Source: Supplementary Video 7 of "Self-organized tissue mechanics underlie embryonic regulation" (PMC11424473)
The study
The authors image quail embryos, perturb them mechanically and model tissue flow, to ask how force along the margin (the ring between embryonic and extraembryonic territories) relates to tissue motion and gene expression. Normally the posterior margin contracts, the anterior margin stretches, and one primitive streak forms.

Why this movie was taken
A hair was laid on the ventral side of stage XI embryos as a gentler perturbation than cutting, adding local friction. Embryos express membrane GFP (grey). Top, model: sketch (grey bar, obstacle), profiles along the margin (contractility magenta, tension green, velocity black; 0 mm is posterior; grey bands presumably mark the obstacle) and deformation grid. Below, experiments: "late" (to t0+14 h; GFP, velocity profile, deformation map) and "early" (to t0+4.5 h; GFP, deformation map, then stained images). In the maps, red is contraction and blue is expansion. Stains: Gdf1 RNA (colour-coded intensity; needed for streak formation), Bra (red; mesendoderm/streak), Sox3 (green; neuroectoderm). Methods give 6 min between frames; scale bars 1 mm.

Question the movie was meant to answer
How do tissue motion, deformation and gene expression behave when a local obstacle crosses the margin, and how does this compare with the model?

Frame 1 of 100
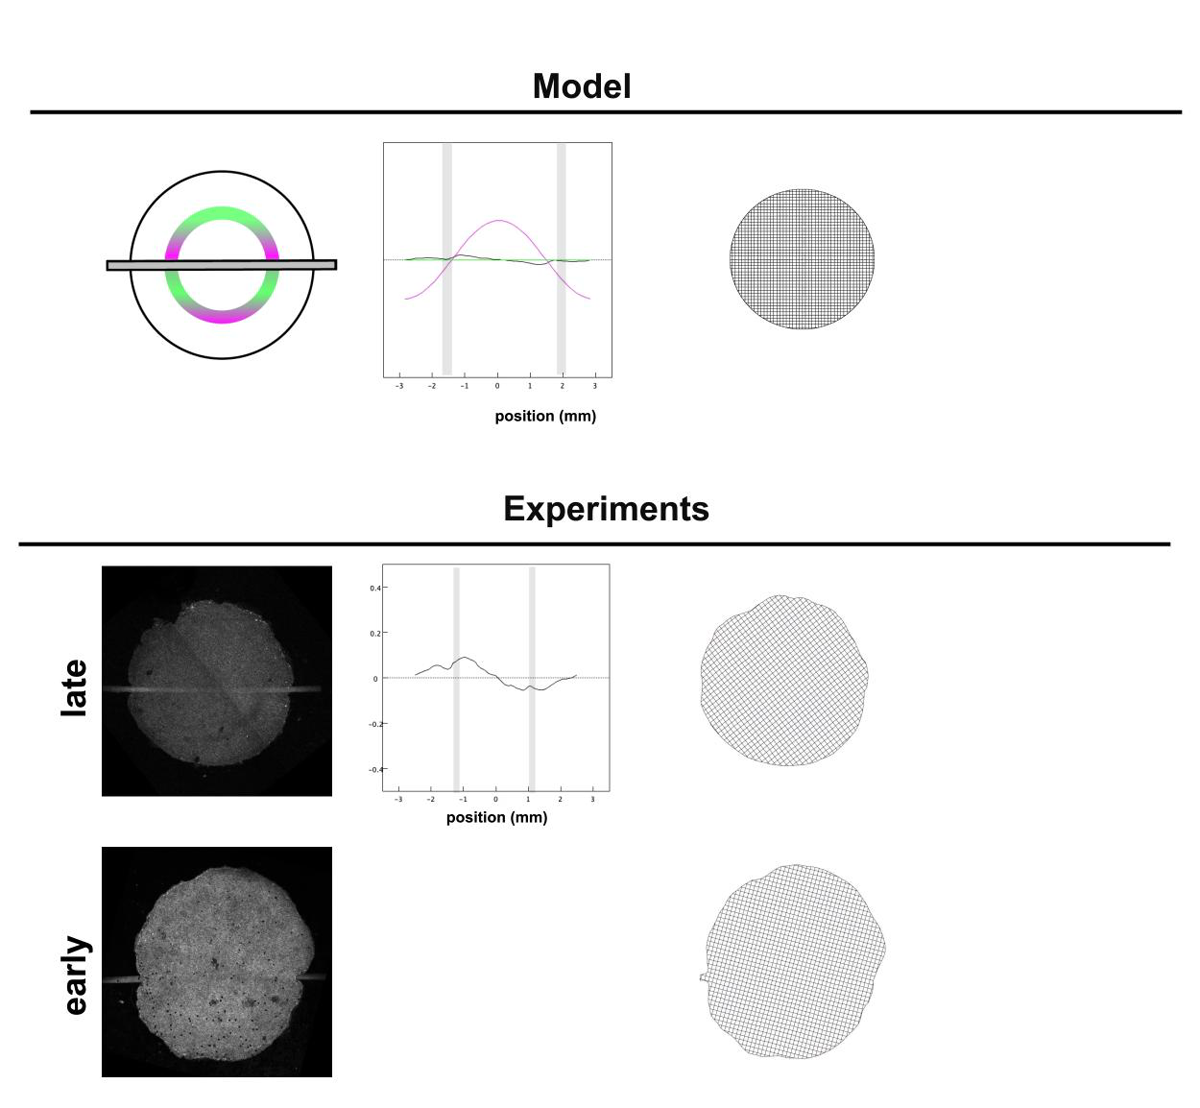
Each disc is a quail blastoderm before streak formation: an epithelial epiblast whose embryonic territory is encircled by the margin. In early avian embryos, actomyosin along this ring generates tension. The posterior margin contracts and draws in flanking tissue while the anterior margin stretches, and Gdf1-expressing posterior margin normally supports a single streak. Because the ring is mechanically continuous, a strong posterior contraction could keep other regions stretched and so hold back contraction there. The hair tests this by adding friction where it crosses the margin on both sides, hindering motion and perhaps force transmission between the anterior and posterior arcs. The sketch suggests that each arc would then have its own contractile and stretched parts, with the anterior arc contracting beside the hair.

At the start, both embryos are intact, fairly uniform membrane-GFP sheets with no visible streak, and their undistorted grids mark the reference state. The margin is already moving in the late embryo: velocity is positive on one flank and negative on the other, which, if positive means increasing position, is convergence on the posterior. It has not dropped to zero at the hair. The model begins similarly, with contractility peaking posteriorly, almost flat tension and weak convergent flow. Gene expression is not yet shown.

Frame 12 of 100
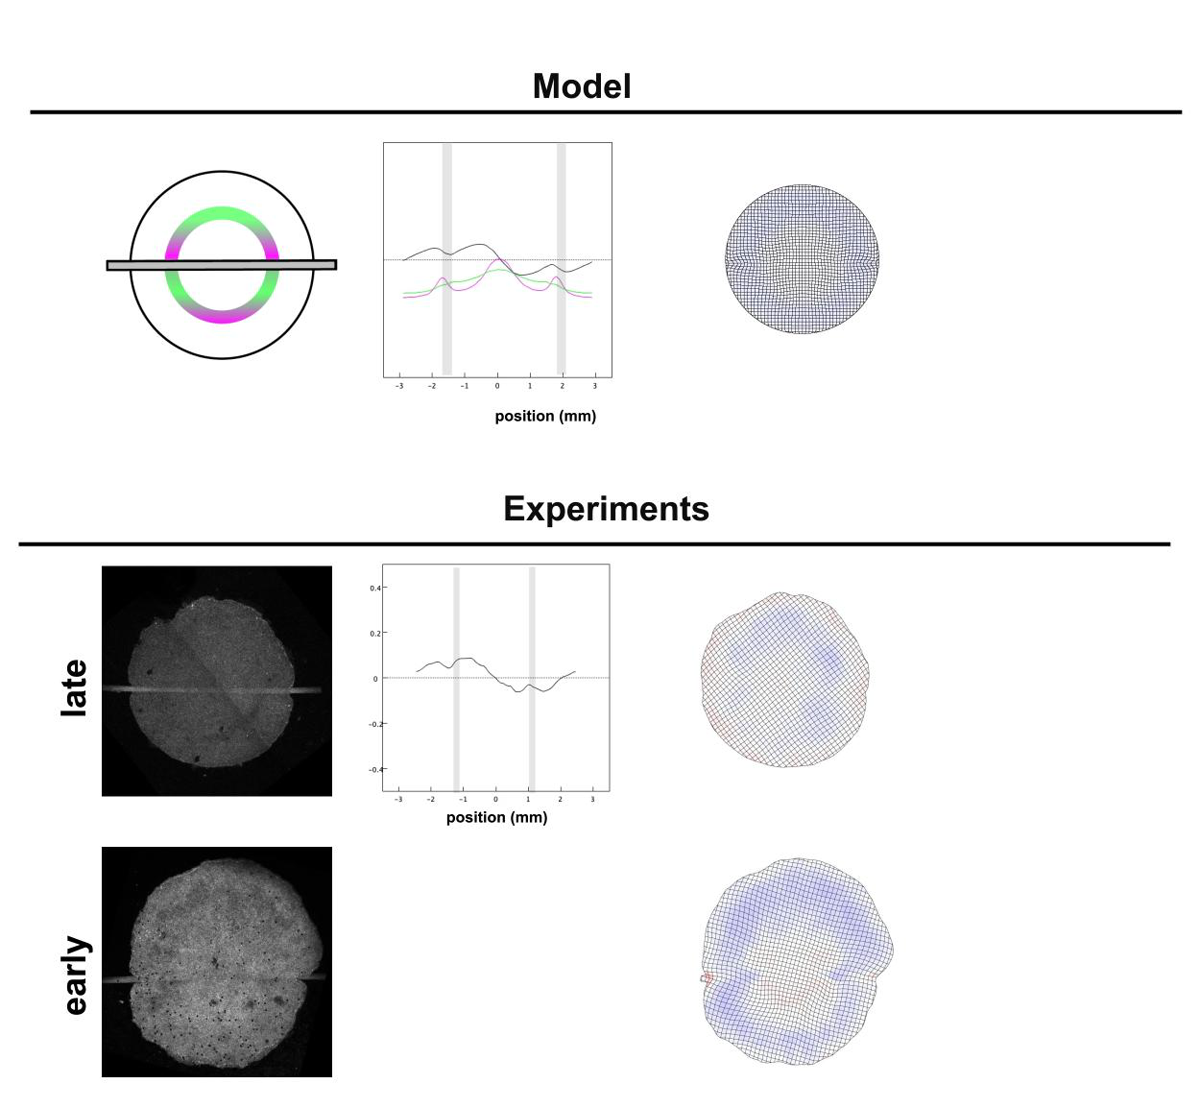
The margin still converges on the posterior, but the hair is beginning to divide this flow. Late-embryo velocity keeps opposite signs on the two flanks, and a local slowing sharpens at one crossing; a dip near the other was already present. The hair therefore acts as drag, not a full stop. Tissue arriving from the anterior should crowd against it, while tissue beyond is pulled away.

In the model, stronger slowing accompanies a change from one broad contractility peak to a posterior peak plus one at each crossing. This fits mechanical feedback in which shortening favours contractility and stretching represses it, although contractility itself is not measured in the embryos.

In the early embryo, peripheral, largely extraembryonic tissue expands, probably through outward spreading of the blastoderm edge. Expansion is interrupted beside the hair, where the outline stays notched, and the posterior centre contracts faintly. The late embryo shows weaker, patchier expansion. Neither embryo has clear ectopic contraction along its margin or a visible streak yet.

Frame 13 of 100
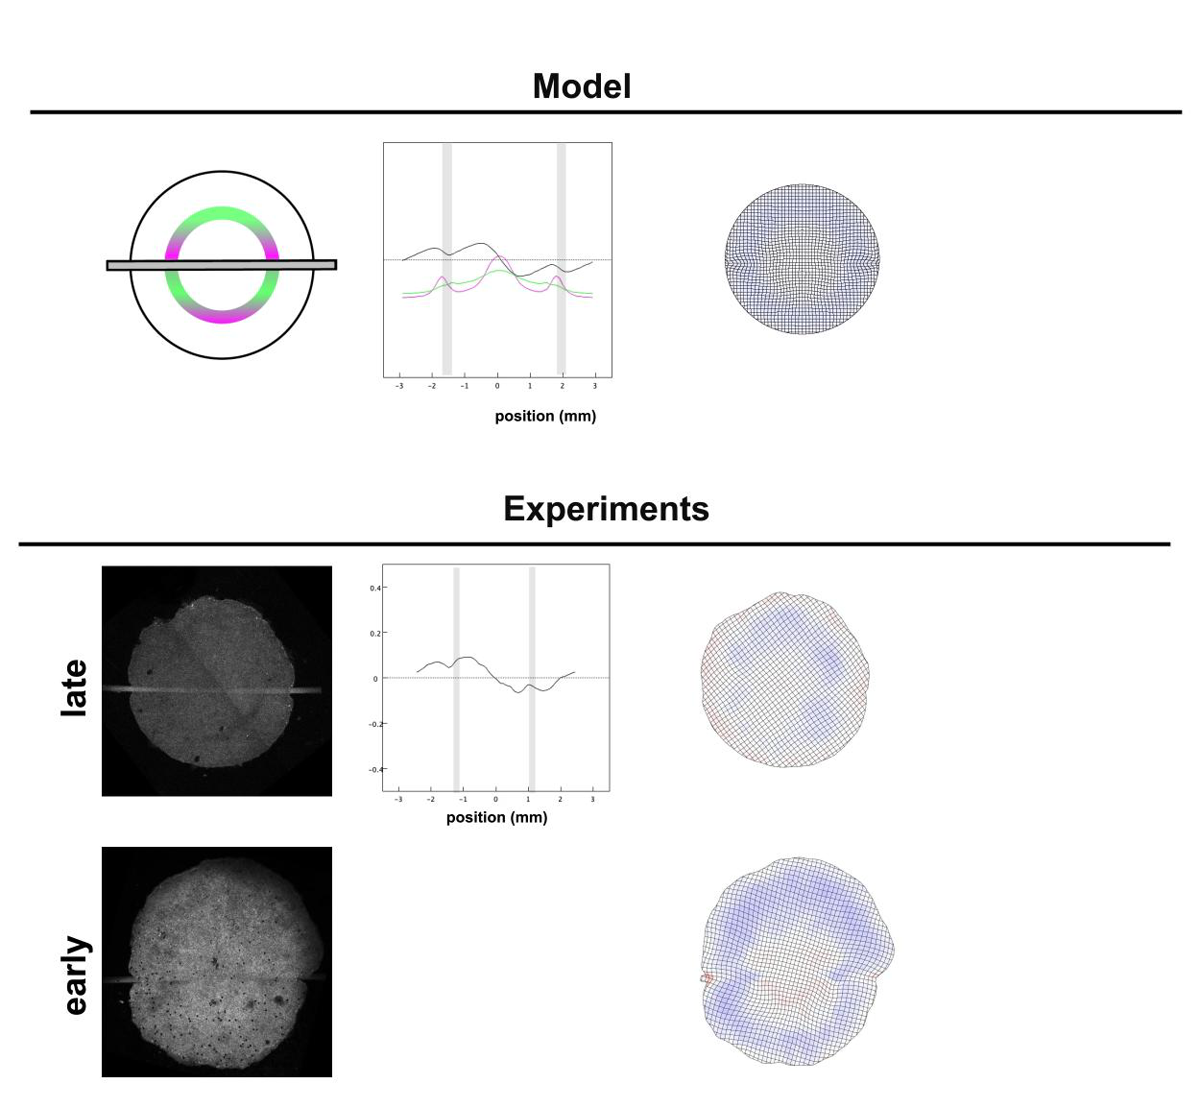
The system changed little over this single step, roughly 6 min at the stated interval, so the margin is holding its flow pattern and slowly building up strain. In the late embryo both flanks still converge on the posterior and slow locally near the hair. The slopes of this profile show where tissue is being compressed. Along each flank the margin slows as it nears the slow point from the anterior side, so it should shorten there. It then speeds up beyond, so it should stretch before the main posterior convergence zone. These are small rate differences, and the late map does not yet show matching contraction at the crossings.

In the early embryo, posterior contraction and peripheral expansion deepen slightly, consistent with slow accumulation of strain. Its GFP brightness shift is probably focus or illumination, not membrane change. The model's posterior contractility peak rises marginally while the peaks at the crossings persist, so it runs ahead of any ectopic contraction seen in tissue.

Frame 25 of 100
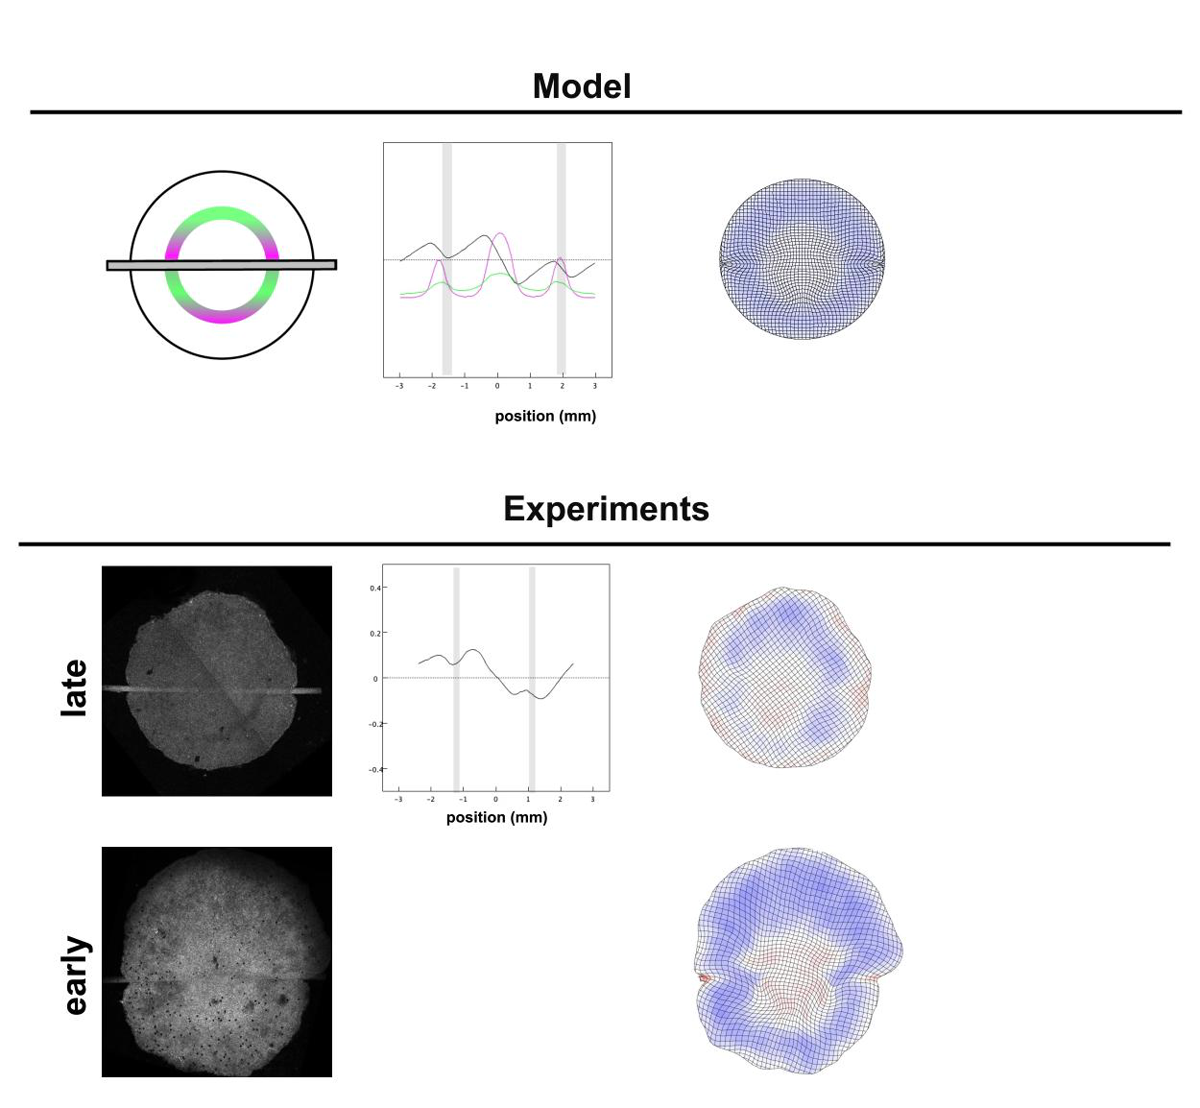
The margin is converging faster, but the hair still holds back its local motion, and now more on one flank than on the other. In the late embryo, one flank speeds up by roughly 40 to 80% on both sides of its crossing while its slow point gains little, so strain concentrates there. On the other flank the tissue at the crossing nearly doubles its speed and the local slowing becomes shallower, so that margin is already slipping past the hair more freely. Neither side stops. Contraction has also emerged faintly in its posterior embryonic tissue, while anterior expansion has strengthened into an arc.

The early embryo now gives the first hint of the predicted extra contraction: alongside the strengthening posterior domain, two faint contracting patches appear just anterior to the hair, one on each side, with expansion reaching inward beside it. This fits crowding on the anterior side and stretching beyond. Passive compression alone could produce these patches; active actomyosin shortening, reinforced by feedback, is possible but not measured.

In the model, contractility rises at all three peaks and falls between them, and motion at the crossings nearly stops, a stronger uncoupling than the late embryo shows.

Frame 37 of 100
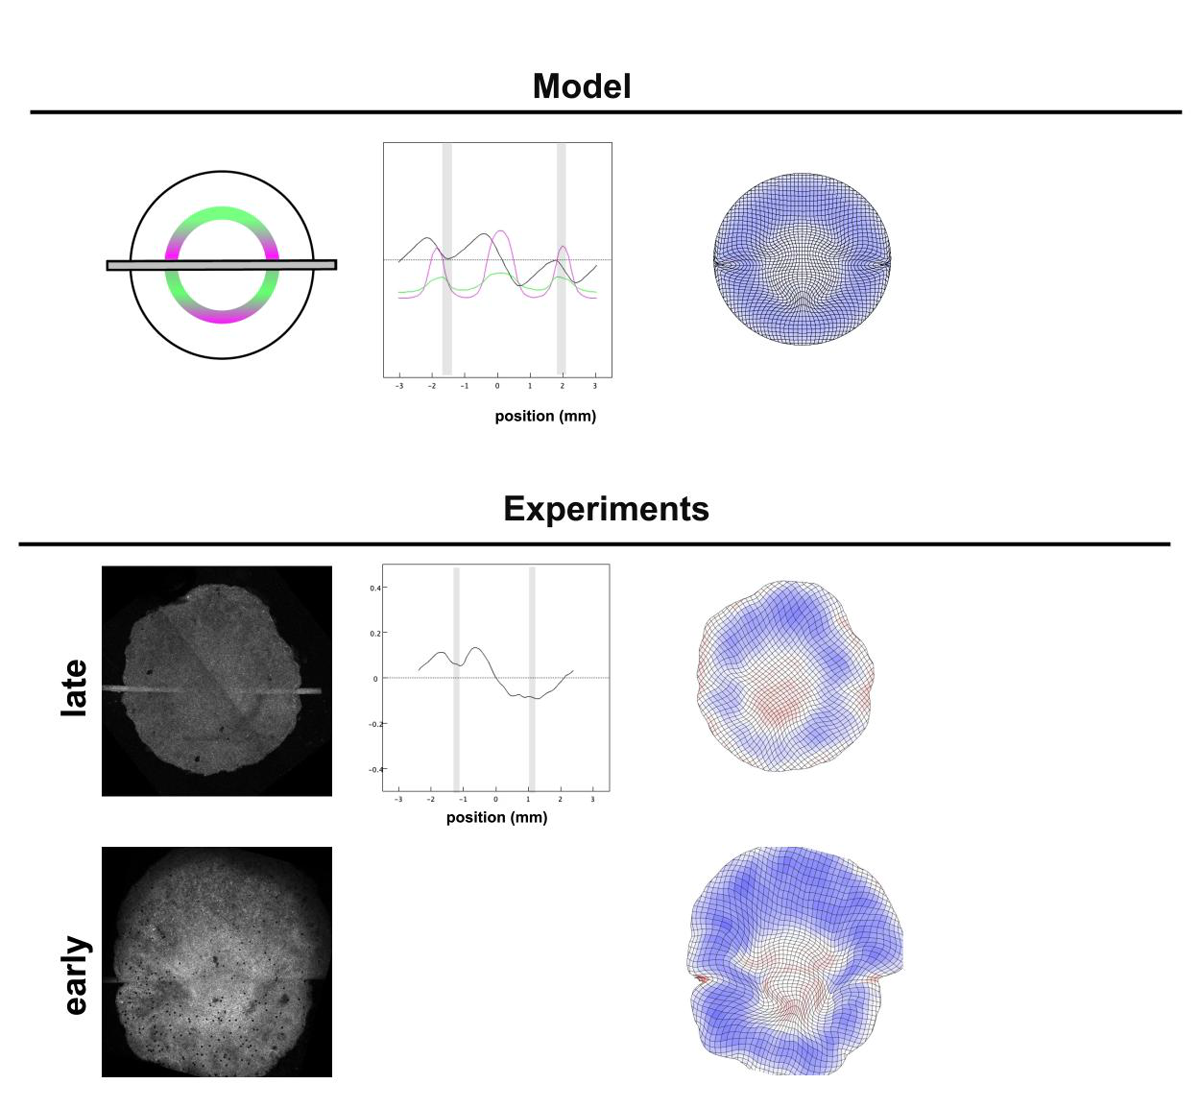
The hair's unequal grip on the two flanks of the late embryo is now plain. One flank keeps a clear slow point at its crossing, with faster tissue on either side. On the other, the local slowing has flattened into a plateau, so that margin probably slips past with less drag, through uneven contact or a larger pull from the posterior. Uncoupling is therefore weak on that side. Its posterior contraction has deepened into a single compact domain, and expansion wraps further around the embryonic territory.

The early embryo follows the prediction better. The two contracting patches anterior to the hair persist and strengthen slightly, and a thin contracted strip begins to join them across the midline just anterior to the hair. The posterior domain strengthens most and concentrates at the midline, with an arm running up one flank, while expanding tissue pushes further inward beside the hair. Patches that persist this long are unlikely to be noise, but a strip following the hair's line suggests that some of the compaction is passive crowding against it.

In the model, the crossing peaks of contractility rise more than the nearly steady posterior peak, as expected if local shortening reinforces itself once motion there is arrested.

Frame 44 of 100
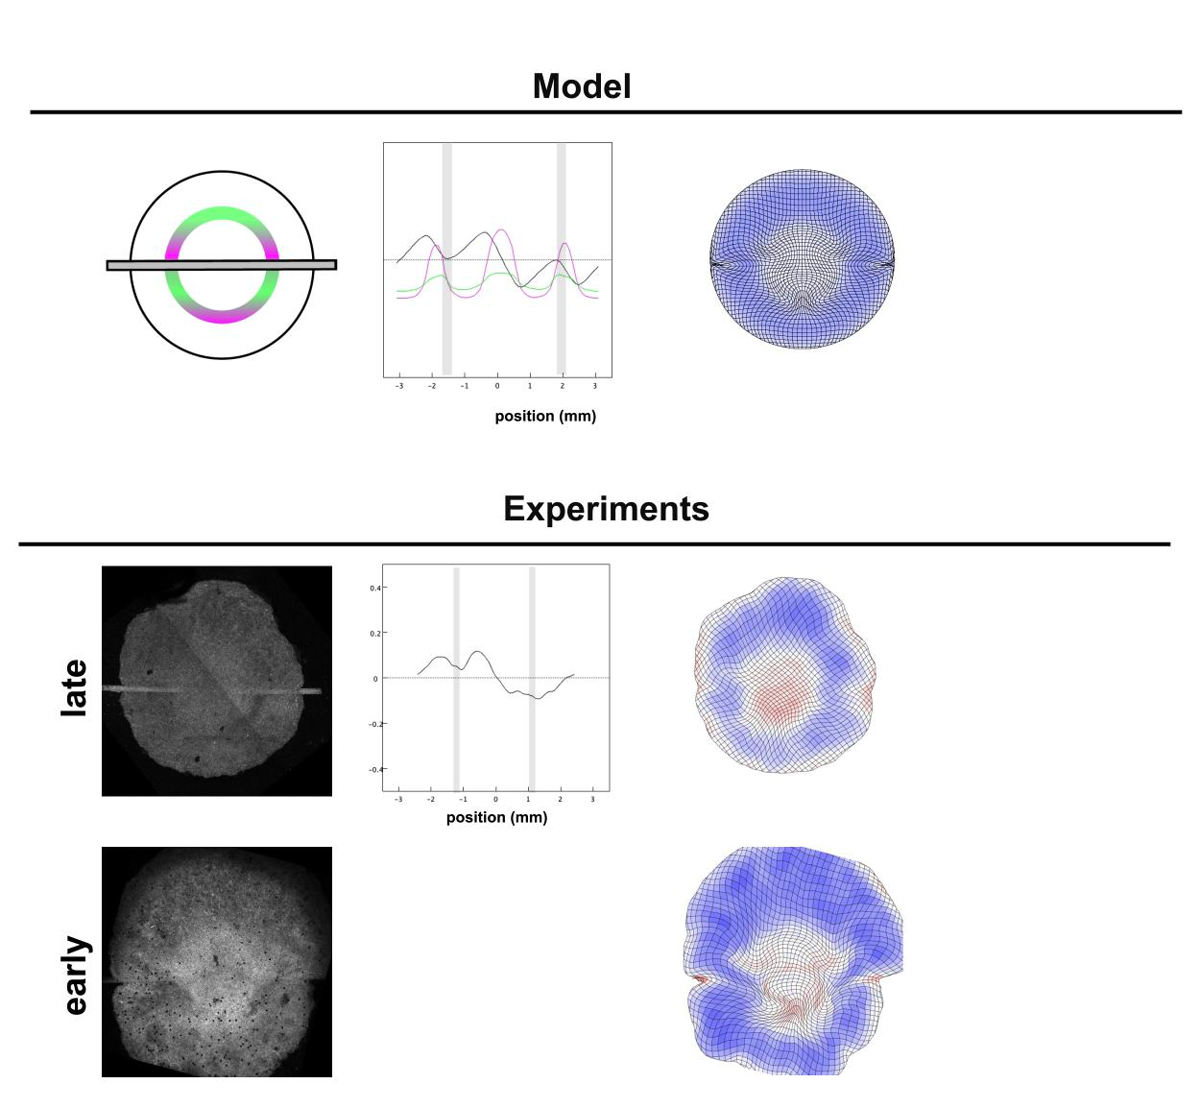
The embryos keep accumulating strain even though the late embryo's margin is now moving more slowly, so its deformation appears to build from sustained rather than accelerating flow. Over roughly 40 minutes its speed falls modestly, most clearly posterior to the hair. One flank keeps its slow point, now just posterior to the crossing, with faster tissue beyond. On the other, motion is fastest near the hair and drops off toward the posterior, so that margin should be shortening across and beyond the crossing, without the stretching expected if the hair were isolating the two arcs. This supports weak, one-sided uncoupling. Posterior contraction still deepens as a single domain.

In the early embryo, contraction now concentrates in the posterior domain, which intensifies clearly, while the tissue anterior to the hair stops following it: one flank patch holds or rises slightly, the other fades a little, and the thin contracted strip joining them along the hair persists. Surrounding expansion deepens. Anterior contraction therefore remains, but it is not amplifying itself as the model's crossing peaks do, at least in accumulated strain; active force remains unmeasured. Stronger effective drag or an earlier tissue state could explain why this embryo shows it and the late one does not.

The model is nearly steady, its crossing peaks rising only slightly.

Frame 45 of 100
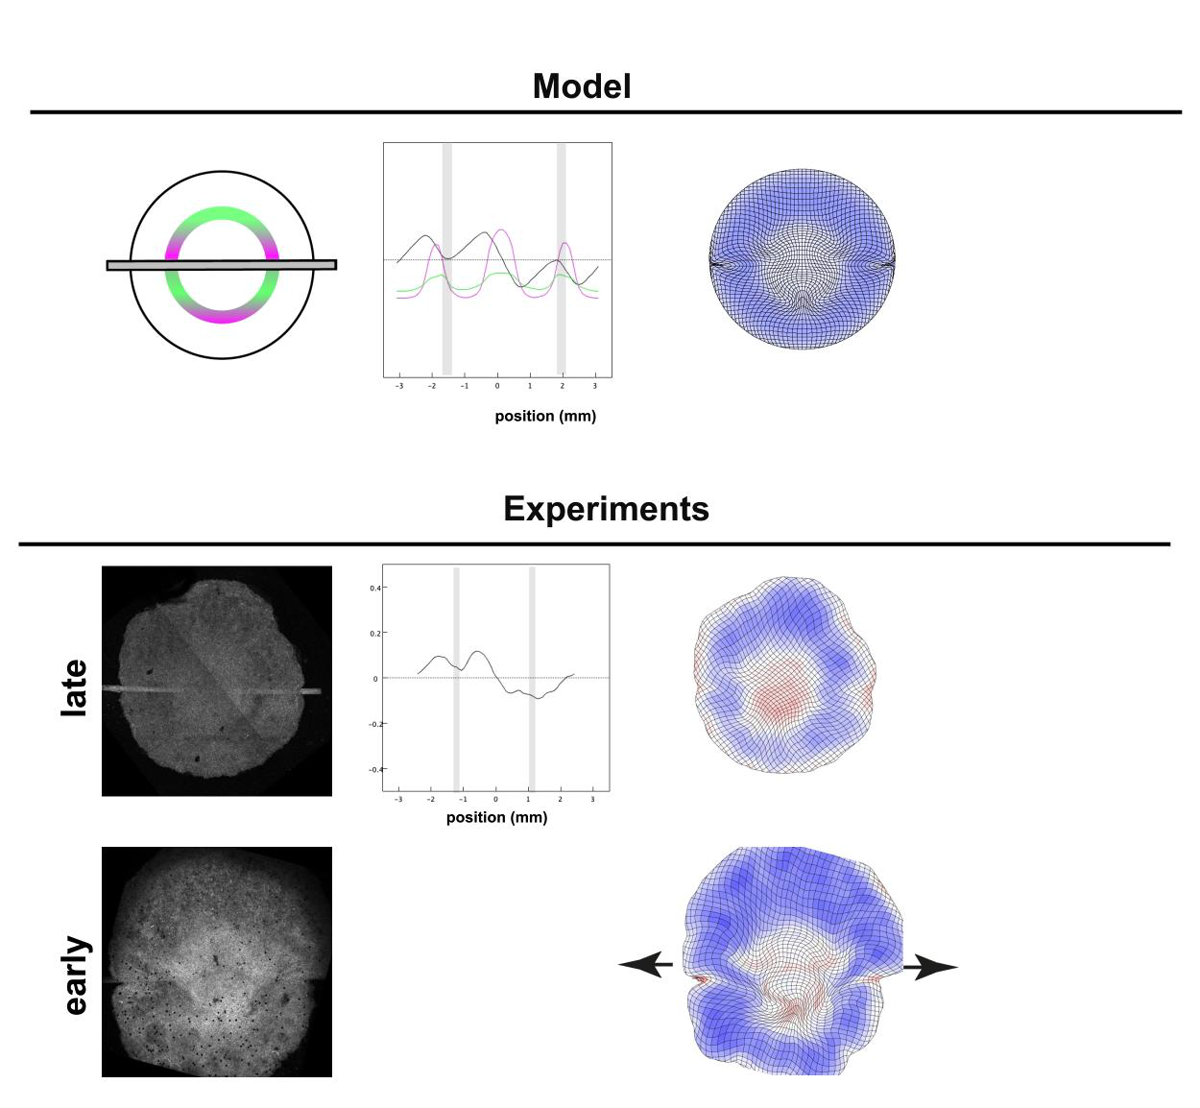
Neither embryo changed visibly in its biology over this single step, about 6 min. The late embryo's margin keeps converging on the posterior, with the same one-sided slow point, and its single posterior contraction domain is unchanged.

The early embryo is now at about its stated endpoint of t0+4.5 h, so its map summarises the strain available to influence gene expression. The posterior domain is strongest, with an arm reaching up one flank. Weaker contraction lies just anterior to the hair, as two unequal flank patches joined across the midline by a thin strip, with expansion reaching inward beside the hair. Small contracted spots also sit where the hair meets the blastoderm's outer edge. They lie well outside the margin, so they are probably pinching by local drag rather than margin contractility.

The outward arrows added beside this map are an annotation, not tissue recoil. If accumulated strain alone drives gene expression, Gdf1 should follow the whole strip; if the response belongs to the margin, it should stay on the flanks. Nothing here decides this yet.

